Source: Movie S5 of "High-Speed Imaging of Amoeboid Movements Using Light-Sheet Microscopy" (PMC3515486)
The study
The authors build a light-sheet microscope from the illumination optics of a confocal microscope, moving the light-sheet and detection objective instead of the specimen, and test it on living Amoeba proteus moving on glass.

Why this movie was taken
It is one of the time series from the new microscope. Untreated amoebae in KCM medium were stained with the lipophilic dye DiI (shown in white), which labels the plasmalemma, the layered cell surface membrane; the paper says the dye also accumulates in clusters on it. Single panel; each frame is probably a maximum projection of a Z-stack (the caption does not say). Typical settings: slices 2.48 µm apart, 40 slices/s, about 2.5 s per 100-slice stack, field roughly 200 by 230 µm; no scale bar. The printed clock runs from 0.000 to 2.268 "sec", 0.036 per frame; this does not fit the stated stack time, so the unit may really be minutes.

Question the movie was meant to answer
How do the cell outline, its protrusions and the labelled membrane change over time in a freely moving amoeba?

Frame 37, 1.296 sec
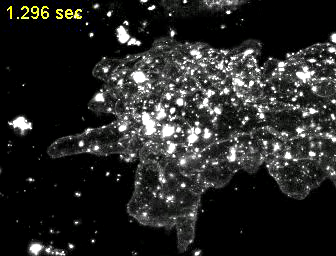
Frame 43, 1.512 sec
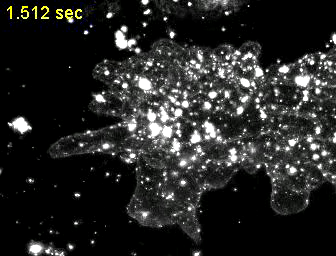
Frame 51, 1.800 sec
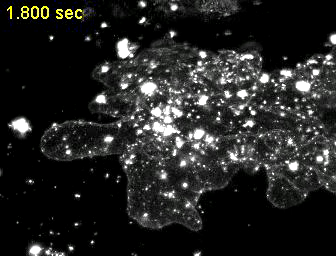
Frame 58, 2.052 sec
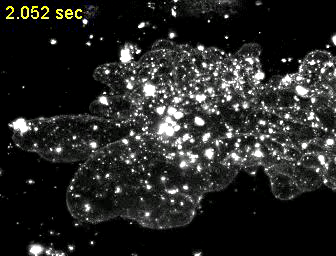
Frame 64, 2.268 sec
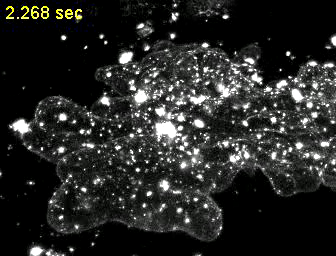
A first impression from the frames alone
A draining, tip-anchored rear pseudopodium refills before its tip moves, during a spontaneous polarity reversal. Seen: clusters in the tapered pseudopodium reverse and run tipward at about 1.6. The shaft thickens while the tip is still held. The tip advances only from about 1.7, as clusters in the middle and front stop and drift back. Established: pressure-driven endoplasmic flow goes where the cortex yields. Inference: the first visible step is filling of an existing lobe from its base, so reversal may begin with falling resistance in the old rear lobes or rising contraction at the front, and not with a new protrusion at a tip. No stimulus is visible, although much of the front is outside the field.

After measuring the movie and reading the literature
Amoeba's old tail arm swells, then moves
In one reversal of one crawling amoeba, an arm at its old rear stopped draining and swelled while its end stayed still, and only then pushed forward, at about the time the old front began to pull back.

What cannot be tested comes first: there are no public slices of this movie, no cytoplasm, actin or myosin marker, and one reversal of one cell. Cause is inference.

An amoeba moving rightwards in Movie S5 reverses. The question is what an arm at its old rear does first.

The observation holds for that arm. After drift correction, with debris at zero velocity, its leading edge stays within about 1-2 px from frame 39 to 47 and advances from frame 48. Before that, clusters inside and on it stop moving towards the body and turn tipward, and its outer part widens from 18.6 to 24.8 px (frames 42-47) with no gain in length. Clusters in the middle and front change sign near frames 46-47.

It is not general. Of three rear parts measured in this cell, one shows the full sequence; the lower lobe fills without clusters leading its edge, and the tapered lower tail simply retracts. Of four other movies opened, none shows the full sequence, and one (S2) shows widening with a held tip that never advances.

Two parts of the reading need correcting. First, this arm does not visibly start filling from its base. Two mid-outer markers turn at frames 42-43, two base markers at 45-46, and the base narrows while the outer half widens. Against a neat outer-first rule, the outermost spot stays still until frame 45, the early width gain is near noise, and the lower lobe fills from its base. Second, the markers are not shown to be endoplasm. Sections of another cell show bright spots on, above and inside the membrane, and the big cluster moves slowly with wall spots, far below published streaming speed.

The mechanism stays open. The arm reverses before the visible front's clusters, which favours a yielding rear. But the front lobe has stopped extending at frames 42-43 and retracts from frame 44, and the front is cut off by the field. Rear yielding and front contraction cannot be separated. A light trigger is not excluded, though the sheet is 559 nm.

The source paper neither reports nor plots this; it pools speeds of extending and retracting protrusions. Inflow with retraction elsewhere at constant volume is known in zebrafish germ cells, and refilling an old lobe is what pressure-driven movement predicts. Older work on amoeba streaming reversal was not reachable by search and may contain the same sequence.

I rate this a real single case of a known kind. Only the timing within one arm might be new. Seconds assume the clock is in minutes (inference).

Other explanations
(1) Rear resistance falls first. FOR: outer arm slows to zero and reverses at f40-43, before mid and front (f46-47). AGAINST: front lobe growth has already stopped at f42-43 and retracts from f44, so the gap is 1-3 frames. 25%, not separable from (2). (2) The front contracts or is blocked first (obstacle or contact outside the field). FOR: front lobe retracts, front area falls. AGAINST: visible front clusters reverse later than the arm. 25%, not separable from (1). (1) and (2) are variants of the redistribution explanation, so figures do not add to 100%. (3) A local squeeze at the arm base. FOR: narrowing base and diverging markers at f42-45. AGAINST: continued draining of the base looks the same; spot F does not move outward until f45; net gain begins at f45. 20% as contributor. (4) Tilt or roll of a raised arm in projection. FOR: oblique geometry, maximum projection. AGAINST: C and E on the same wall turn at different times; neck spot and tip stay fixed; the arm later gains large area. 10% overall, more for the small changes at f42-44. (5) Response to the 559 nm sheet: A. proteus streaming changes after blue light, but the sheet runs throughout and is longer in wavelength. 10% as trigger. (6) Drift, splice or threshold artefact: under 3%.

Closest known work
Nearest opened: PMC6391022 (passages): zebrafish germ cells; bleb inflation occurs with cytoplasmic inflow at constant cell volume while the back retracts. Same principle; differs in cell, and in being new blebs, not an old lobe. PMC9986612 (passages): A. proteus light-sheet with DiI dots on the membrane, pressure-driven locomotion; same species and marker, but the passages found do not describe reversal or refilling. PMC3734023 (passages): amoeba extract; flow into pseudopod-like structures where a contracting boundary breaks, and a tail retraction model. PMC12873120 (passages): A. proteus streaming 23 um/s; direction changed in 60% of cells after blue light. PMC6478327 (passages): Physarum model, flow lags pressure. Left as new: only the timing in one refilling old rear arm, N = 1. From memory, untested: mid-twentieth-century work on amoeba streaming reversal, including claims that flow near the new front starts first; searches did not reach it.

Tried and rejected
Dense TV-L1 optical flow gave spurious motion for static debris (up to 30 px/frame) and was discarded. The first width measure was clipped by its window and replaced. Template tracking with a forward-backward check held debris at zero and replaced the flow; its 12 px limit makes it conservative for fast spots, so key tracks were linked by eye from detected peaks and refined by centroid. Registration on the large left debris failed after f35, when the cell entered its window. Ordering rear against front was tried and is not resolved. 'Outer half first' as a general rule was tested on the lower lobe and failed. Debris 'motion' after f57 is the cell entering the region.

